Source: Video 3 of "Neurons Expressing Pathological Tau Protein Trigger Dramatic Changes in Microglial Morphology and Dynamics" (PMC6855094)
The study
The authors use live imaging of transgenic zebrafish to examine how microglia, the resident macrophages of the brain, behave around neurons expressing a disease-causing human Tau protein (hTau P301L), a model of tauopathy.

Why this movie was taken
It is part of the description of how microglia and Tau-expressing neurons interact in the living brain. It is a dorsal view of the optic tectum of an anaesthetised, agarose-mounted 7 dpf Tg(ApoE-eGFP; HuC-hTauP301L:DsRed) fish, imaged by confocal microscopy. Green (eGFP) labels microglia; red (DsRed) labels neurons expressing hTau P301L, which is expressed in a mosaic pattern. There is one merged panel. A white arrow marks the event to follow, centred on one DsRed neuron; its position changes during the movie. The large green areas at the left and right are not identified in the paper. Frames are 30 s apart, for about 30 min. No clock or scale bar is visible in the frames seen.

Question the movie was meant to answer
How do microglia behave towards hTau P301L-expressing neurons over time, and what happens to the marked neuron?

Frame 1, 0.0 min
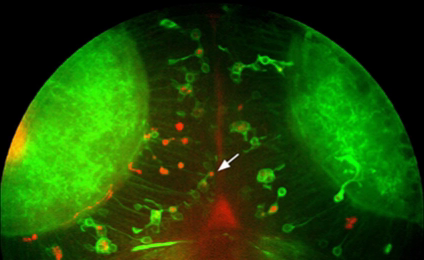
In this larval optic tectum, microglia patrol among neurons, a mosaic subset of which expresses human Tau P301L. In zebrafish generally, microglia settle the tectum during the first days of life, drawn there partly by dying neurons. They sample their surroundings with motile processes, and when they meet "eat-me" signals such as exposed phosphatidylserine, they engulf the cell into a phagosome and digest it. Mutant Tau stresses neurons, so the experiment asks whether microglia seek out and remove Tau-expressing cells, and how fast.

The microglia already look phagocytically busy. Many eGFP cells are rounded, with ring-like outlines suggesting large vacuoles, and several hold DsRed material inside, probably remains of Tau neurons engulfed earlier, though overlap in depth could mimic some of these. Others extend branches. Meanwhile, several compact DsRed bodies left of the midline have no clear microglial contact, so Tau expression does not mean every neuron is under attack at once.

The marked DsRed neuron, beside the midline, sits at the tip of a short process from a vacuolated microglia that already carries some DsRed signal. This looks like contact, possibly the start of engulfment. Its small, round profile might indicate a dying cell, but one frame cannot show that. The fine eGFP fibres crossing the tectum are probably radial glia, and the broad lateral eGFP areas remain unidentified.

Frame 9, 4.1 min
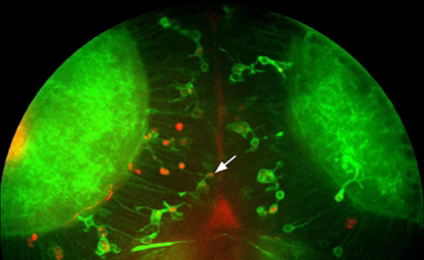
The microglia holds its contact with the marked neuron while its neighbours keep remodelling. The neuron stays at the end of the same short process for all four minutes, with no eGFP cup closing around it and no clear pull toward the cell body. A contact this stable argues against a passing touch and fits tethering before uptake, though its trigger is unseen. The neuron's DsRed falls by about a quarter, more than the slow fade of the tissue background; since nothing visibly encloses it, a small shift in depth is the likeliest cause.

Elsewhere, processes move within a minute or two, as expected from actin-driven protrusion. A microglia left of the midline sends a long process to the lateral eGFP border by about 2 min, and another near the front of the tectum withdraws a bulb-tipped arm. The caudal microglia holding DsRed material fans out new branches while keeping its cargo.

One of the compact DsRed bodies left of the midline dims by 1.5 min and gains a faint eGFP outline, while its neighbours stay bright, so bleaching alone is unlikely. It is probably being enclosed, or drifting in depth beside a microglia.

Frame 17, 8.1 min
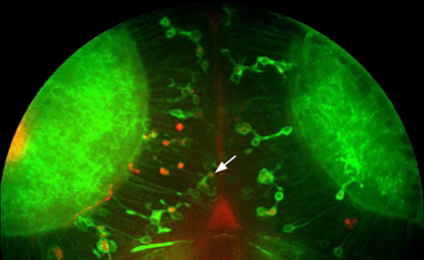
The contact with the marked neuron is still holding at 8 minutes. The process stays anchored and looks broader near the neuron from about 6 min, which could mean that the microglia is putting more cytoplasm into this contact. The neuron neither moves toward the cell body nor loses much more DsRed, so there is no sign of uptake or breakdown: eGFP lies only on the side facing the process, and the opposite side stays bare. The target is gripped but not yet wrapped.

Other microglia keep reshaping by extension and withdrawal. One right of the midline builds a long lateral arm, which thickens and ends in a bulb, while its vacuolated body stays put. The process that had reached the left lateral border is lost after about 6 min, and a short, swollen arm appears near its base, probably from retraction, though it is brighter than the lost process and may partly rise from another depth.

The dimmed DsRed body left of the midline keeps its eGFP outline, which favours enclosure. The caudal-left DsRed bodies vanish within a minute, too fast for digestion, so they probably moved away.

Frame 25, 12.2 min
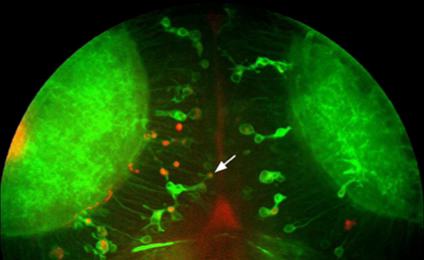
The microglia touching the marked neuron becomes joined to a large, eGFP-rich mass on its lateral side, without letting go of the neuron. From about 10 min lobes appear beside its vacuole; by 11.7 min they are bright, branched arms, and by 12.2 min they merge into one mass bridged to the vacuole. The eGFP there nearly triples while the original body loses little, so cytoplasm already in view cannot simply have flowed across. More of this cell probably rises from another depth, or a neighbour joins: the caudal, cargo-holding microglia grows a bulb-tipped branch from about 10.7 min that meets the mass by 12.2 min.

An eGFP tip touches the paired DsRed bodies from 10.7 min, and a thin arm then links them to the mass. The marked neuron stays almost in place at the end of a stretched, narrower process, still without a cup. A free DsRed body starts shifting toward the pair from about 10 min, its cause unseen.

At the caudal end of the left lateral border, an empty-looking microglial vacuole fills with DsRed between about 8.5 and 12 min. No free body enters from the side, so the cargo probably comes from another depth. A more rostral microglia sends a blunt arm laterally, while several DsRed bodies remain bright and unengulfed, so targeting is still selective or slow.

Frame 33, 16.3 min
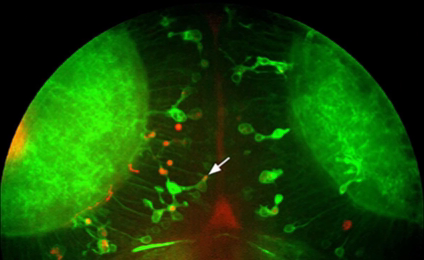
The microglia now appears to be reeling in the marked neuron. The neuron draws closer to the faint DsRed-containing vacuole on the process in two steps, from 12.2 to about 14 min and again after 15 min, while that vacuole barely moves, so the link between them shortens by about a quarter. By 16.3 min the neuron looks stretched along this link, as if under tension. This supports tethering followed by uptake: actomyosin contraction or transport along the process probably pulls the target inward, though no closed phagosome is visible. Its DsRed rises slightly, so digestion is not evident.

The lateral arms gather into a compact, bright body that keeps a thin arm on the paired DsRed bodies, so several targets are touched at once. In other zebrafish work, microglia with many branches still engulf only one dying neuron at a time [PMC9674339]. A neighbouring DsRed body shifts further toward that pair, mostly between 12.7 and 13.7 min, with no visible eGFP around it, so the cause is unclear.

The link to the caudal, cargo-holding cell thickens by about 13.7 min, and that cell then grows bulb-tipped branches. Further rostrally, a microglia thins its blunt lateral arm while a process links it with its neighbour.

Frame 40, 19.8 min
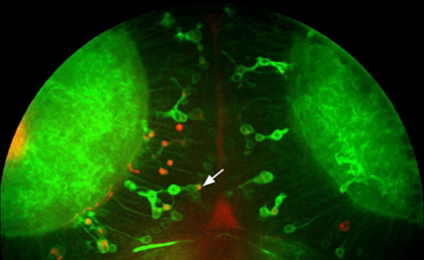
The microglia brings the marked neuron to the vacuole at the end of its process and probably engulfs it there. Between 16.3 and about 18 min the DsRed slides along its link, loses its stretched shape and becomes a compact spot, while the wedge-shaped vacuole opens into a ring; from about 17.3 to 19.3 min eGFP borders the spot on every side. This fits a phagosome closing at a branch tip, the commoner route when zebrafish microglia take up dying neurons [PMC9674339], though the merged view cannot prove a seal. The DsRed brightens strongly, so it is not being digested yet; the target has probably come closer to the focal plane. By 19.8 min it sits at the medial edge of this compartment, still apart from the main body.

Meanwhile the microglia lets go of the paired DsRed bodies by about 18 min, and they remain bright, so contact does not commit a neuron to engulfment. Its compact body becomes a ring around a dark vacuole. The caudal cell's bulb-tipped branches swell and merge into a lateral lobe that bridges to this ring, so they may be one branched microglia or two touching cells. A bulb-tipped arm then extends laterally from the lobe.

Across the midline, another microglia sends out a long process medially within about a minute, probably surveillance.

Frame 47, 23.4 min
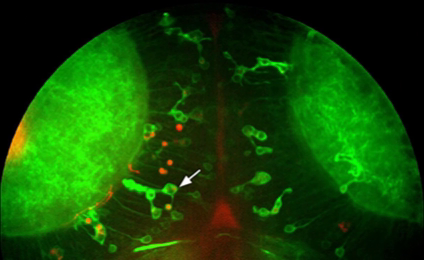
The microglia now carries the marked neuron into its main cell body. The DsRed spot and the vacuole beside it travel together toward the ring-shaped body, mostly between 19.8 and 21.4 min, while that body barely moves. The two compartments then crowd into one rounded profile, and by 22.9–23.4 min the DsRed lies within its eGFP outline. This strongly favours engulfment over docking. In other zebrafish work, phagosomes that form at branch tips are transported to the cell body [PMC9674339] and phagosomes fuse with one compartment, the gastrosome [PMC13250125]; motor-driven transport is probable here, but fusion isn't resolved. The DsRed holds its brightness through most of the journey, then halves within about a minute after 22.4 min without spreading out. So abrupt a loss could be a change in depth as easily as early breakdown.

Meanwhile eGFP-rich cytoplasm fills the lateral arm into a thick lobe, while the nearby DsRed pair stays free. At the left lateral border, one microglia forms a ring with DsRed along its rim, and further caudally two DsRed-holding compartments come together in one spindle-shaped cell at about 21.4–22.4 min, another sign that cargo is gathered inward. Across the midline, one microglia gathers its beaded arm against its body.

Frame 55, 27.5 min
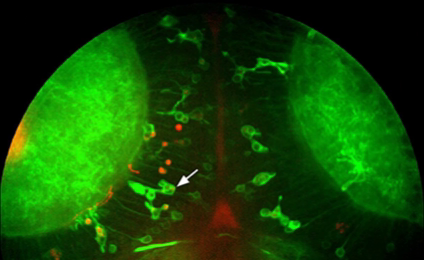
The microglia holds the marked neuron's remains inside its body and resumes remodelling around them. The dim DsRed stays within the eGFP outline throughout, through changes in the body's shape, which strengthens the case for engulfment. No further clear loss of DsRed appears, so digestion, if begun, outlasts these minutes.

The thick lateral lobe smooths and shortens toward the body, while a new blunt lobe rises rostrally by 27.5 min, so actin-driven protrusion is probably redirected despite the cargo. The thin thread from the body to the caudal DsRed compartment breaks by about 24 min, and by 27.5 min that compartment begins to shift toward the caudal cell. The eGFP bridge between the lateral lobe and the caudal cell thins at about 26 min but does not clearly break, so one branched microglia and two touching cells both remain possible.

Across the midline, a microglia shortens its rostral arm and pushes out a bulbous caudal lobe from about 25 min, reaching a neighbouring eGFP cell by 27 min. The nearby free DsRed neurons remain bright and untouched, so uptake stays selective.

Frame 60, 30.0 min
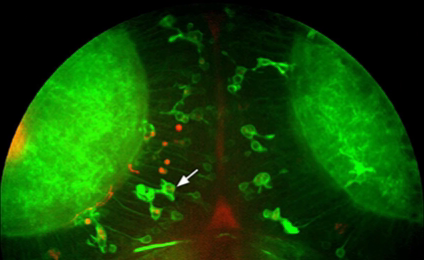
The microglia keeps the marked neuron's remains inside its body through the end of the movie, while pushing pointed protrusions from the rostral and caudal sides of that body from about 28.5 min. The dim DsRed is still there at 30 min, no weaker than at 23.9 min, so uptake took minutes, but digestion was not seen.

The caudal microglia repeats the inward transport: its DsRed compartment begins at the tip of an arm, stretches toward the body at 28.5–29 min, then sits within it by 29.5 min. Its DsRed dips during the move and then recovers, so this is relocation rather than breakdown. Actomyosin contraction or motor transport could do this. An eGFP link still joins this cell to the lateral lobe, so whether they are one cell or two stays open. The lobe itself rounds up around dark vacuoles.

Across the midline, one microglia extends a lateral arm, another pushes a vacuolated lobe caudally, and the most caudal one withdraws its rostral process. Several bright DsRed neurons remain free, so within this half hour Tau expression alone did not ensure engulfment.

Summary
Microglia in this larval tectum survey by extending and withdrawing processes within minutes, probably through actin remodelling, and hold neuronal material in vacuoles. Several already held DsRed material at 0 min, and one caudolateral vacuole filled with it at about 8.5–12 min. One microglia kept the marked Tau neuron at the tip of a short process for about 12 min without a visible cup. From about 10 min a bright eGFP mass joined it laterally, probably rising from another depth or including a neighbour, because the signal nearly tripled; an arm reached a pair of other DsRed bodies and let go by about 18 min. Between 12 and 18 min the neuron was drawn in two bouts to a vacuole on the process, looking stretched at 16.3 min, and eGFP then bordered it on every side (17.3–19.3 min). Neuron and vacuole next travelled to the main body, mostly by 21.4 min. The DsRed halved abruptly at 22.4–23.4 min, then stayed level inside the eGFP outline until 30 min. The caudal microglia similarly drew in a DsRed compartment at 28.5–29.5 min. Force generation by actomyosin or motors is inferred, and digestion was not seen.

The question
Microglia are mobile and phagocytic around Tau-expressing neurons, but do not take up every one within half an hour. The marked neuron was held (0–12 min), pulled inward (12–18 min), most likely engulfed at the branch tip (about 17–19 min) and carried into the cell body (by 23.4 min), remaining inside at 30 min. The movie answers the marked neuron's fate fairly clearly, though a merged view cannot prove a sealed phagosome. It answers the general behaviour only partly: several DsRed bodies stayed bright and free. In the same study's wild-type movie, microglia also reshape their processes while their bodies largely stay put, so process movement alone is not a response to Tau. Without control neurons or a death marker, this movie cannot show whether microglia respond to Tau, to dying cells or to corpses, nor whether the marked neuron was alive when seized.

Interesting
First, holding comes about 12 min before the pull, and the target travels to the cell body after it seems enclosed. Zebrafish microglia clearing ordinary dying neurons likewise form phagosomes at branch tips and transport them to the body, using microtubule-containing branches [PMC9674339], so the Tau neuron may be handled by the normal route. I am fairly sure of the sequence, less of its mechanism. Membrane, actin, microtubule and phosphatidylserine reporters, with myosin or microtubule inhibition, could test it.

Second, the DsRed pair was contacted and released, unharmed in appearance. Microglia may check for an eat-me signal before committing, or be limited to one uptake at a time, as reported for dying neurons, where about 40% of phagocytic cups abort [PMC9674339]. Contact is likely but depth overlap is possible, and this is one case. Higher-resolution stacks with annexin V or caspase reporters, comparing Tau and control neurons, would help.

Third, eGFP joined the engulfing microglia to the caudal, cargo-holding one in two places: a thin thread broke by about 24 min, while a bridge through the lateral lobe persisted. They could be touching neighbours or lobes of one branched cell. I am unsure, and saw no definite transfer. Mosaic multicolour microglial labelling would separate the cells, and photoconverting the cargo in one would reveal transfer.

